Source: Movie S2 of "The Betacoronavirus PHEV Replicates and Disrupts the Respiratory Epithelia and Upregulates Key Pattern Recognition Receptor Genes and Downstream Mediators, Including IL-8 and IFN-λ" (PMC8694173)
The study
The authors grow primary epithelial cells from the trachea of neonatal pigs on transwell inserts at an air-liquid interface for about 27 to 30 days, until they differentiate into a layer that includes ciliated and mucus-secreting cells. They inoculate these cultures with PHEV and study the cells and their innate immune response, alongside tracheal tissue from pigs.

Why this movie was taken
It follows cultures inoculated with PHEV strain 67N (inoculum left on for 6 h, then removed and the cells washed); a companion movie shows mock-inoculated cultures. Transmitted light, grey, no fluorescent marker; the paper's micrographs use relief contrast, presumably also here. Single panel, viewed onto the culture. Printed labels give hours post-inoculation (hpi), from 6hpi in the first frame to 48hpi in the last. It is probably separate short clips joined together, so field and lighting may change between labels; this is not stated. Frame interval and scale are not given.

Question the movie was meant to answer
What do the cell layer and its ciliary movement look like at different times after inoculation with the virus?

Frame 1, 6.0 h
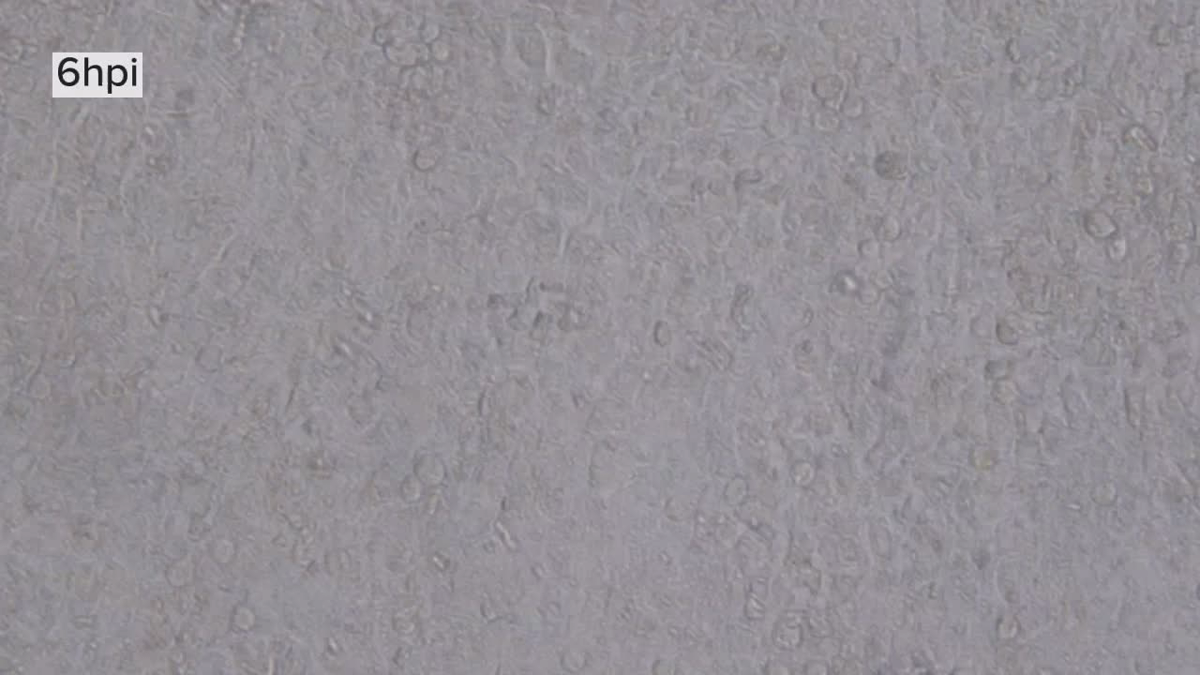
The culture rebuilds the lining of a pig's trachea: ciliated cells, mucus-secreting cells and the basal cells that replace them, joined by tight junctions into a sheet with its apical face in air. Beating cilia sweep mucus and trapped particles along, and in the animal this carries them toward the throat. In related betacoronaviruses, spike and hemagglutinin-esterase engage O-acetylated sialic acids, which other work finds in variable amounts on the tissues of many hosts, pigs among them (PMC5588038), and the virus then replicates in the cytoplasm. The experiment asks whether PHEV that enters this layer goes on to damage the cells, strip their cilia or stop the beat.

At 6 h the epithelium is still a continuous sheet, with closely packed outlines across the field and no gaps or bare membrane. Scattered rounded, refractile bodies, some in small clusters, stand out against it; they could be bulging goblet cells, mucus or shed cells. The mock-inoculated culture carries similar bodies at 6 h, so they are not evidence of viral injury. The inoculum has only just been washed off, so infected cells are probably early in viral RNA and protein synthesis, with little time for structural damage. Individual cilia are not resolved, and one still cannot show whether they beat; that needs successive frames.

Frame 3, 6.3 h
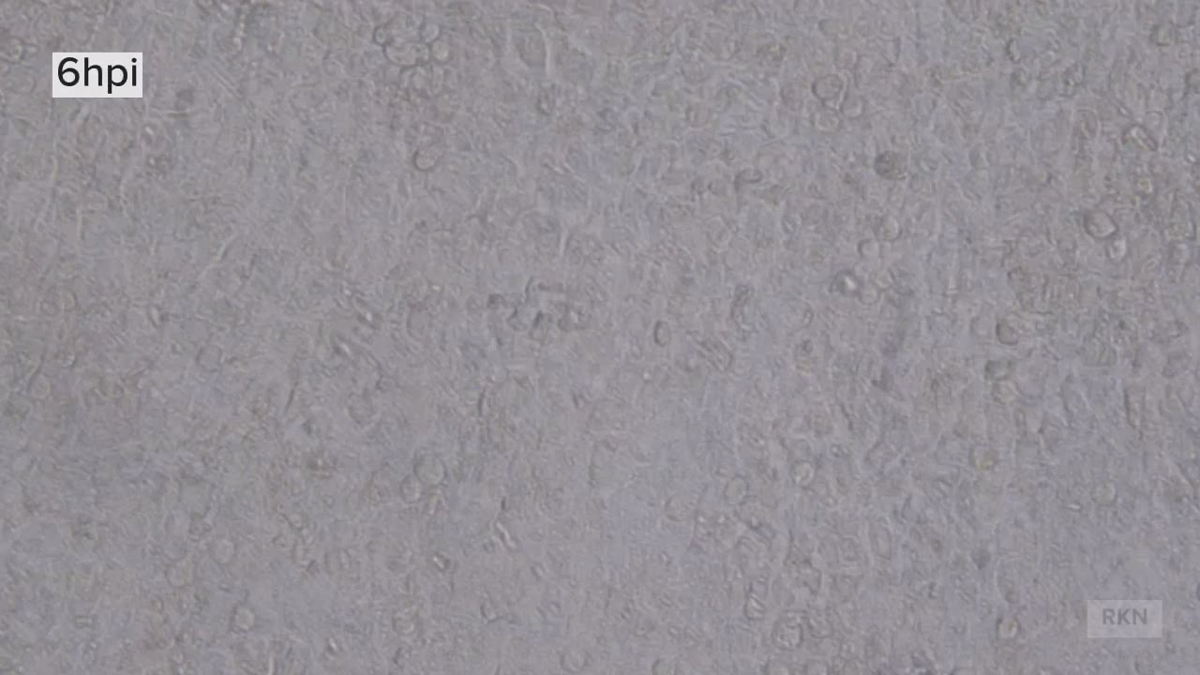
The epithelium does not visibly change its structure here: the sheet stays continuous, and no cell rounds up, detaches or opens a gap. The printed label still reads 6hpi, so this is probably the same short clip, spanning seconds rather than a fraction of an hour, which is far too brief for viral replication to alter cell shape.

The rounded bodies, singles and clusters alike, keep their places relative to their neighbours, so they are not loose particles riding on moving mucus. They are more likely bulging cells within the sheet, or shed cells and mucus stuck to it. One small cluster in mid-sheet changes more than the rest of the field while staying in place. Beating cilia could cause such a local shimmer, since airway cilia beat many times a second and can be active between anchored bodies, but a few frames cannot establish a beat. This clip serves as the structural baseline for later hours.

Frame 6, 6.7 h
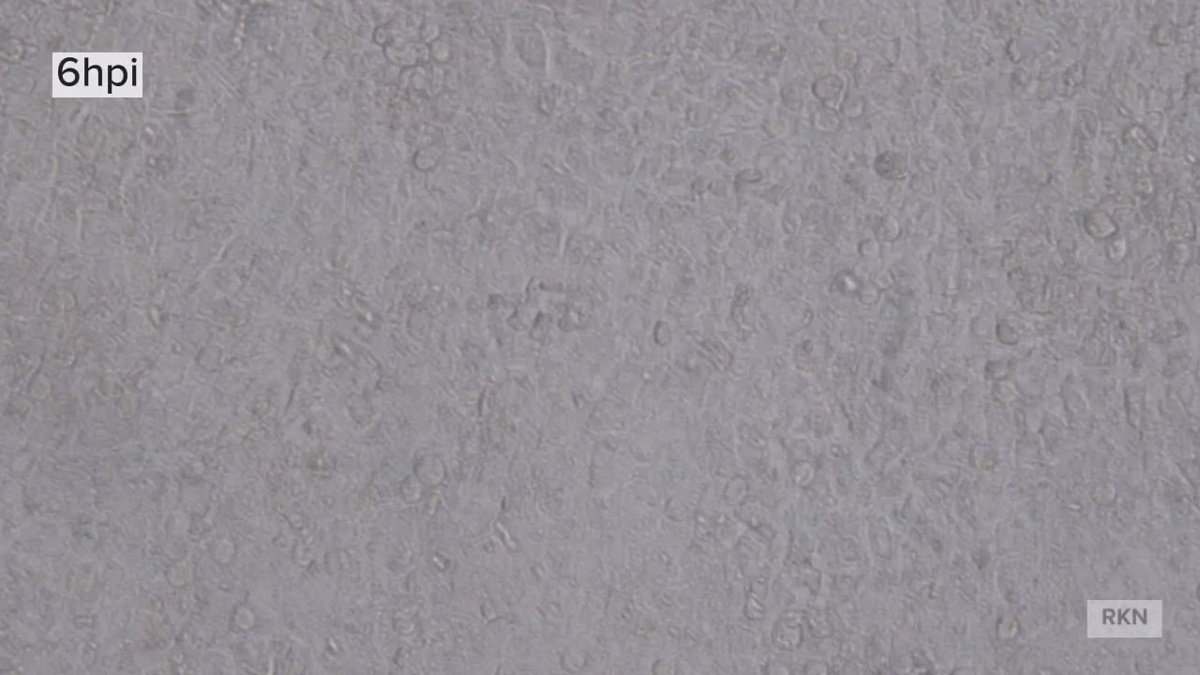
The epithelium again holds steady: the same bulging bodies and clusters keep their shape and their neighbours, and no cell rounds up, is extruded or leaves a gap. The label still reads 6hpi, so this is probably a few more seconds of the same clip. That is too short to judge cell loss, since epithelial sheets usually take minutes to tens of minutes to squeeze out a dying cell.

Nothing drifts across the apical surface either, so no mucus or debris is visibly being carried. With the inoculum just washed away, there may simply be little loose material for cilia to move, so this does not argue that PHEV has stopped them. The small mid-sheet cluster that shimmered before does so again, well above the very quiet background, without moving away. Repeated change in one fixed place fits a few cells with beating cilia better than a general flicker of the image, but neither cilia nor a beat rate can be resolved.

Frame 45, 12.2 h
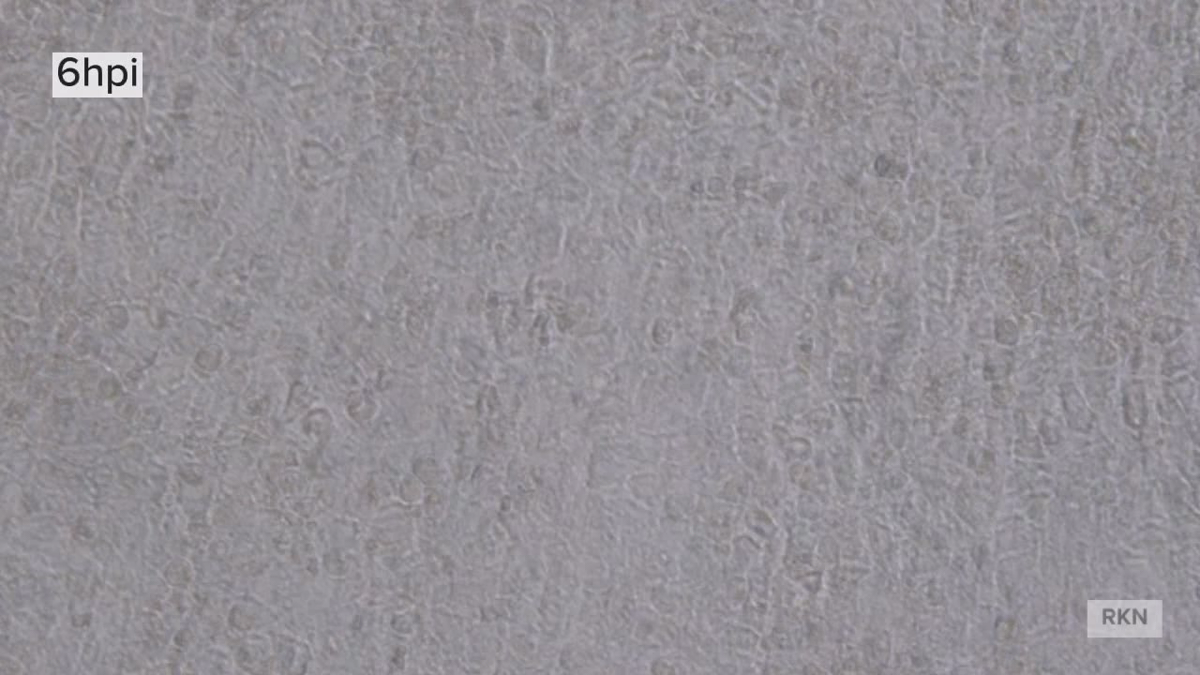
The epithelium probably does not change its structure here; the focus seems to move gradually to another level of it. Refractile bodies, including the large pair and the clusters, fade where they sit, without drifting, shrinking or leaving holes. Over the same period a mesh of thin bright lines and other rounded outlines sharpens across the whole field. Cells dying or being extruded would go one by one and out of step, and the label still reads 6hpi, so this is not six hours of infection.

The change does show depth: many of the bodies lie at a different height from the mesh, as expected if they are bulging or adherent cells on a layered epithelium. The lines are probably cell borders, and the sheet looks continuous at this level too. Beneath the slow refocusing, the small mid-sheet cluster keeps shimmering in place, varying about four times as much as the typical surface. It is probably moved by cilia that still beat, although their rate cannot be read.

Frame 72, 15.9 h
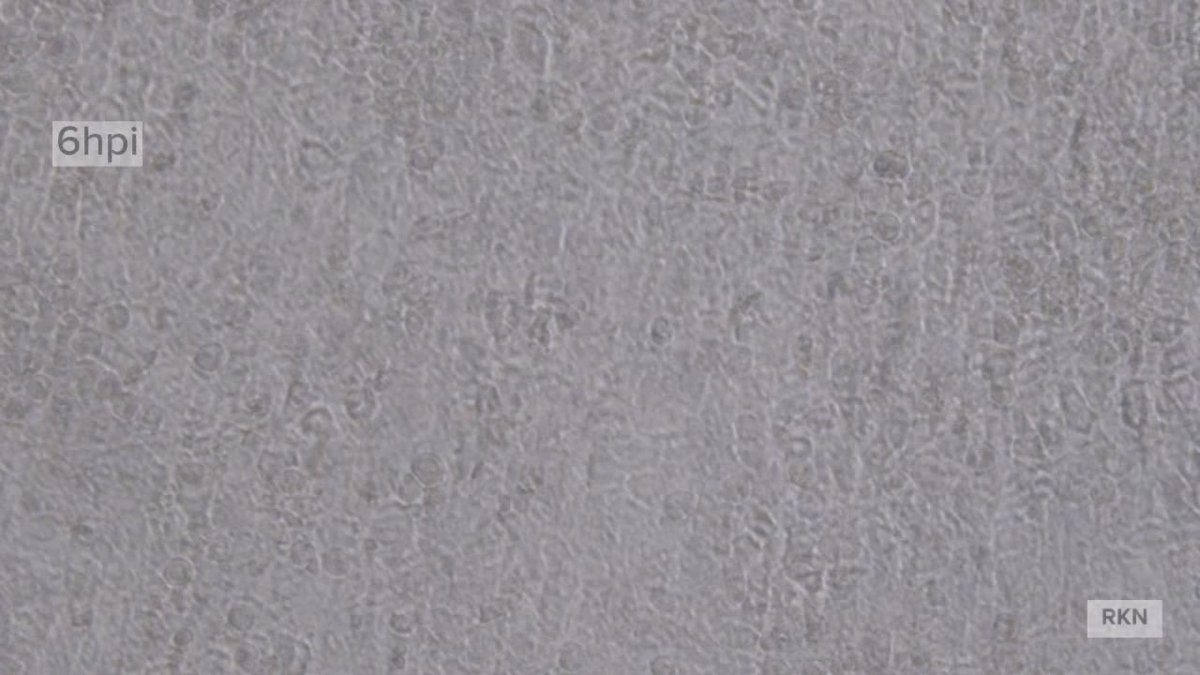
The epithelium holds its structure to what looks like the end of the 6 h clip, since the printed 6hpi label is now sliding and fading. The thin lines that are probably cell borders stay in place, and the dark body and paired curved outlines keep their neighbours. Some round and polygonal outlines sharpen slightly without moving or enlarging, most likely from another small focus shift rather than cells swelling or rounding up. No cell leaves the sheet and no gap opens.

A few small patches, in and near the mid-sheet cluster, continue to shimmer in place at three to four times the typical surface variation. The simplest reading is that scattered ciliated cells are still beating at 6 h, as the authors' group reports for both mock and PHEV-inoculated cultures up to 24 h (PMC11209522). The layer therefore shows no visible injury, but that does not mean it is uninfected. In other betacoronaviruses, the first progeny are released from cell lines at roughly this stage, usually before cells visibly deteriorate.

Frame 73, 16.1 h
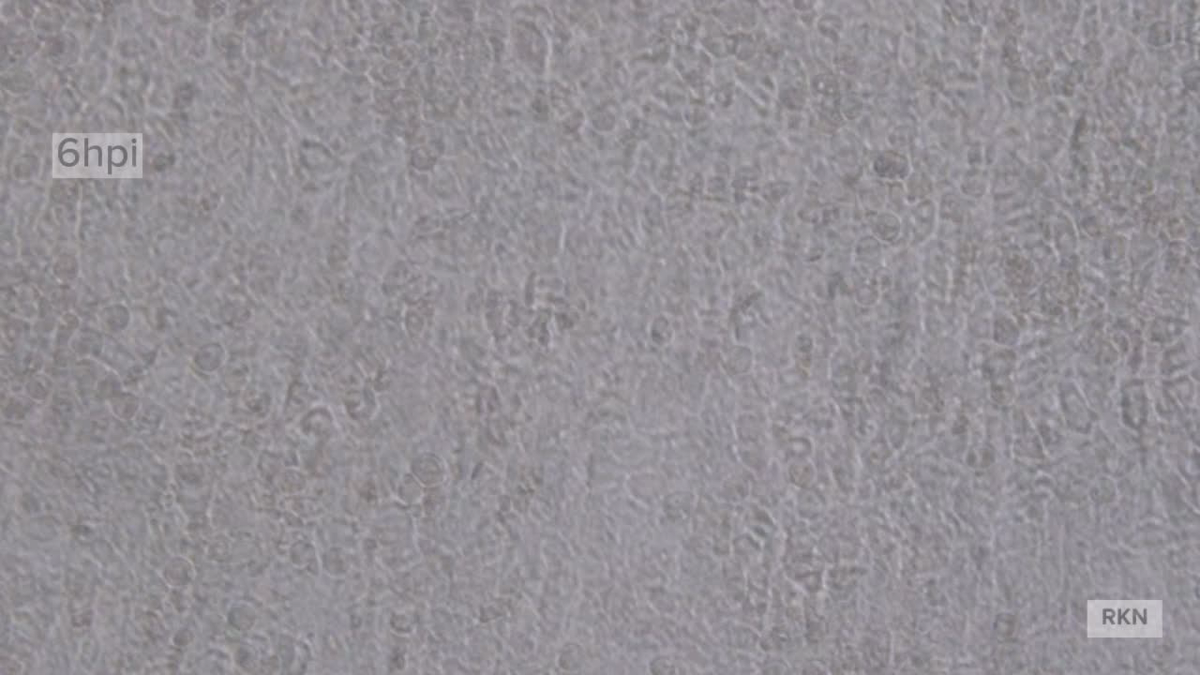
The epithelium does not visibly change over this step. The round cell outlines, the dark body and the paired curved outlines all keep their size, sharpness and neighbours, and no cell rounds up, leaves the sheet or exposes bare membrane. The label still reads 6hpi and is partway through its exit, so this is probably a fraction of a second of the same clip and not further infection time.

Over so short an interval, stable outlines show only that the cells are not being carried or deformed. They cannot show whether PHEV is replicating inside them. Ciliary beating could still be active, since the fine texture between the outlines varies slightly, but no more than frame-to-frame flicker and with no patch standing out as a beating cell. The structural baseline stands, and any effect of the virus has to be judged from the later clips.

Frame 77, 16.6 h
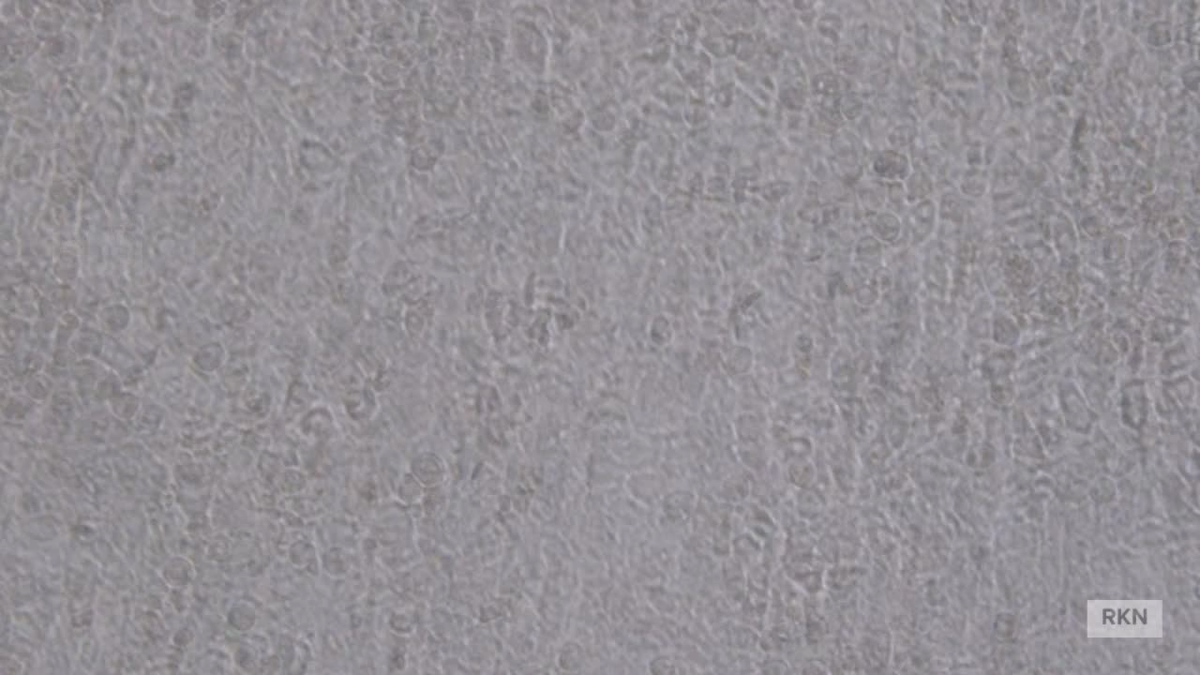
The epithelium does not visibly change its structure. The oval cells, the paired curved outlines and the thin lines between them keep their shape and their neighbours, and no cell rounds up, is extruded or leaves a gap. The patch that the fading 6hpi label had covered shows the same close-packed texture, so no lesion was hidden there. The label is now gone but the cells are the same ones, so this is still the end of the 6 h clip and not a culture more than 16 h into infection.

This stability therefore says nothing about how well the cells withstand later rounds of PHEV replication. It shows only that the layer is mechanically quiet over a moment, with its cells still held in place by their attachments. Two of the small patches that shimmered earlier vary again here, well above the rest of the surface and without moving away. That supports persistent local beating at 6 h, though at this detail a beat cannot be counted.

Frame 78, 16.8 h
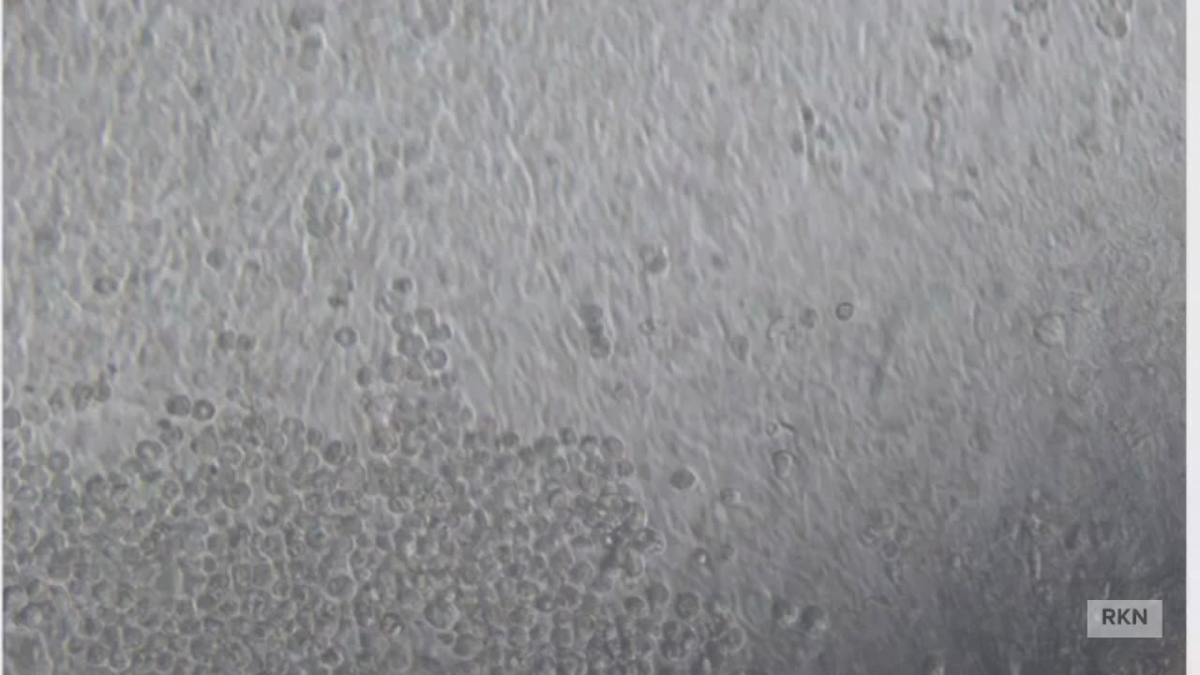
The epithelium here is almost certainly a different field from a later clip. None of the earlier cells can be recognised and no new hpi label is visible yet, so the abrupt change is not cells rounding up within moments, and the infection time is unknown.

Here hundreds of rounded, refractile cells crowd into one patch with a fairly distinct edge, while single cells and short chains lie scattered beyond it over a finely streaked layer. They may be cells that have lost their attachments and been extruded, then collected on the surface by mucus, ciliary flow or washing. They could equally be a domed, cobblestone-like region still within the sheet. The streaks are probably elongated cells or surface ridges, and no bare membrane can be identified.

Crowds of rounded cells also appear in the mock-inoculated culture of the companion movie, so this patch alone is not a sign of PHEV. One frame cannot show whether cilia are beating.

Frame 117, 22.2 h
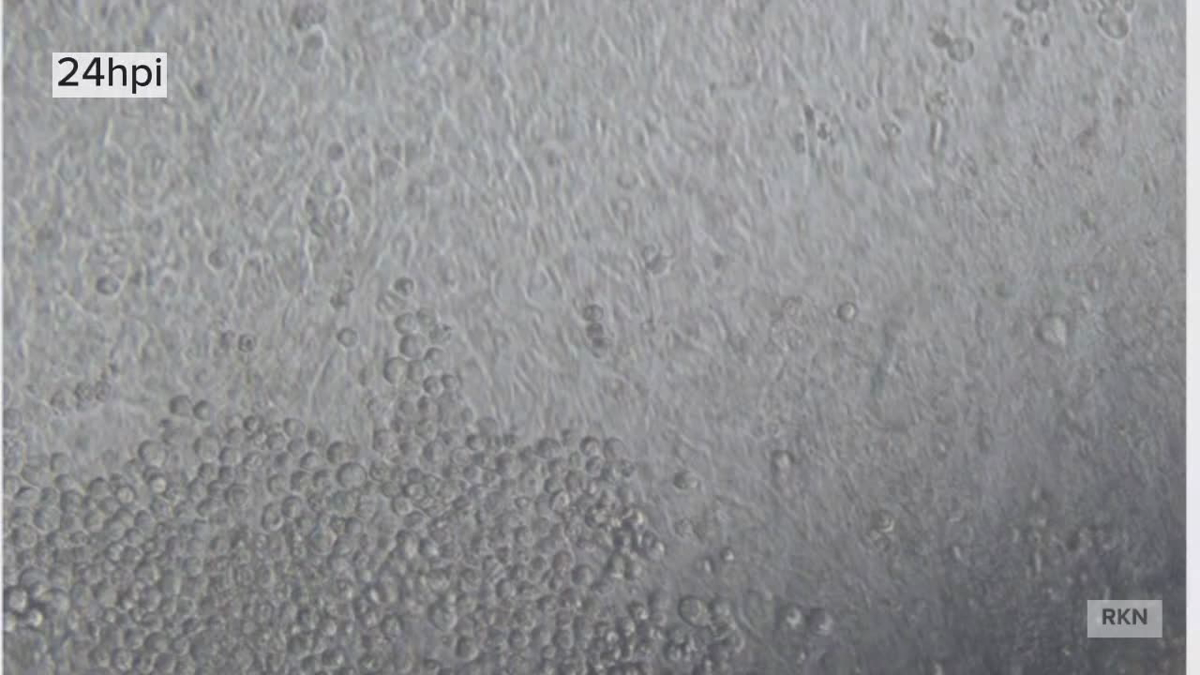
The epithelium still has something moving on it: a granular, roughly cell-sized body just beyond the crowded patch slides about two cell widths toward the patch, while the cells beside it stay put. A shift of focus cannot carry one body past fixed neighbours, so it is loose and is probably pushed by cilia, mucus or fluid flow. Elsewhere around the patch edge and beyond it, several small patches shimmer in place, at four to six times the typical surface variation. These are probably ciliated cells still beating, although single cilia are not resolved.

The printed label now dates this field to 24 hpi. In the authors' later study, PHEV-inoculated cultures looked normal and kept active cilia up to that time (PMC11209522), which agrees with this. Most of the crowded cells hold their neighbours. Round outlines become crisper while the streaked layer alters across the whole field, best explained by refocusing. Many then look like discrete spheres, which slightly favours rounded cells lying on or bulging from the epithelium.

The mock culture at 24 h also carries crowded rounded cells, so PHEV need not explain them. No bare membrane shows between them.

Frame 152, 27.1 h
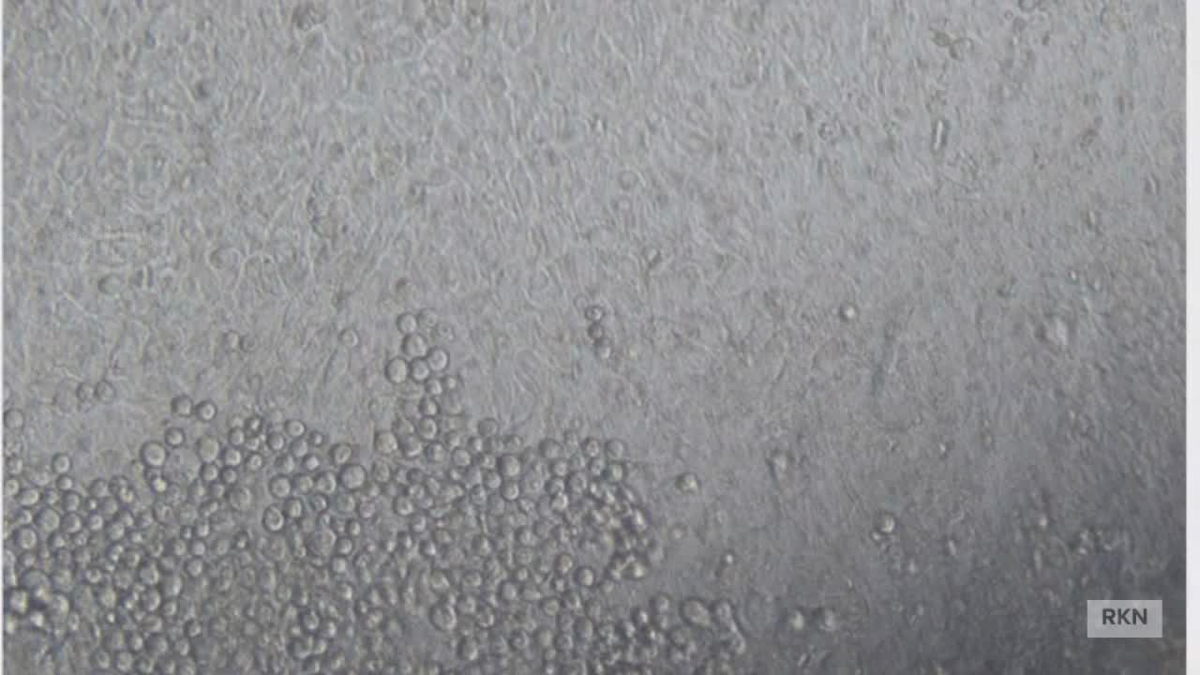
The epithelium keeps most of its arrangement to the end of the 24 hpi clip. The granular body that slid toward the crowded patch now slows and almost halts, moving only a fraction of a cell width further, as if mucus or contact with a neighbour holds it. Small patches at and beyond the patch edge continue to shimmer in place, up to five or six times the typical surface variation, so ciliary beating probably persists here.

Much of the other change is the level in focus. The crowded round cells, the column rising from the patch edge and the small chain beyond it all hold their neighbours, while they gain bright centres and dark rims together and the streaked layer softens. Cells dying or swelling would not change in step across the field. The contrast supports separate, nearly spherical cells at a different height from the streaked layer, probably resting on or bulging from it. A bright centre reflects roundness and focus, not whether a cell is alive.

No cell is seen detaching, and the mock culture has similar rounded cells at this time, so extrusion caused by PHEV remains a guess.

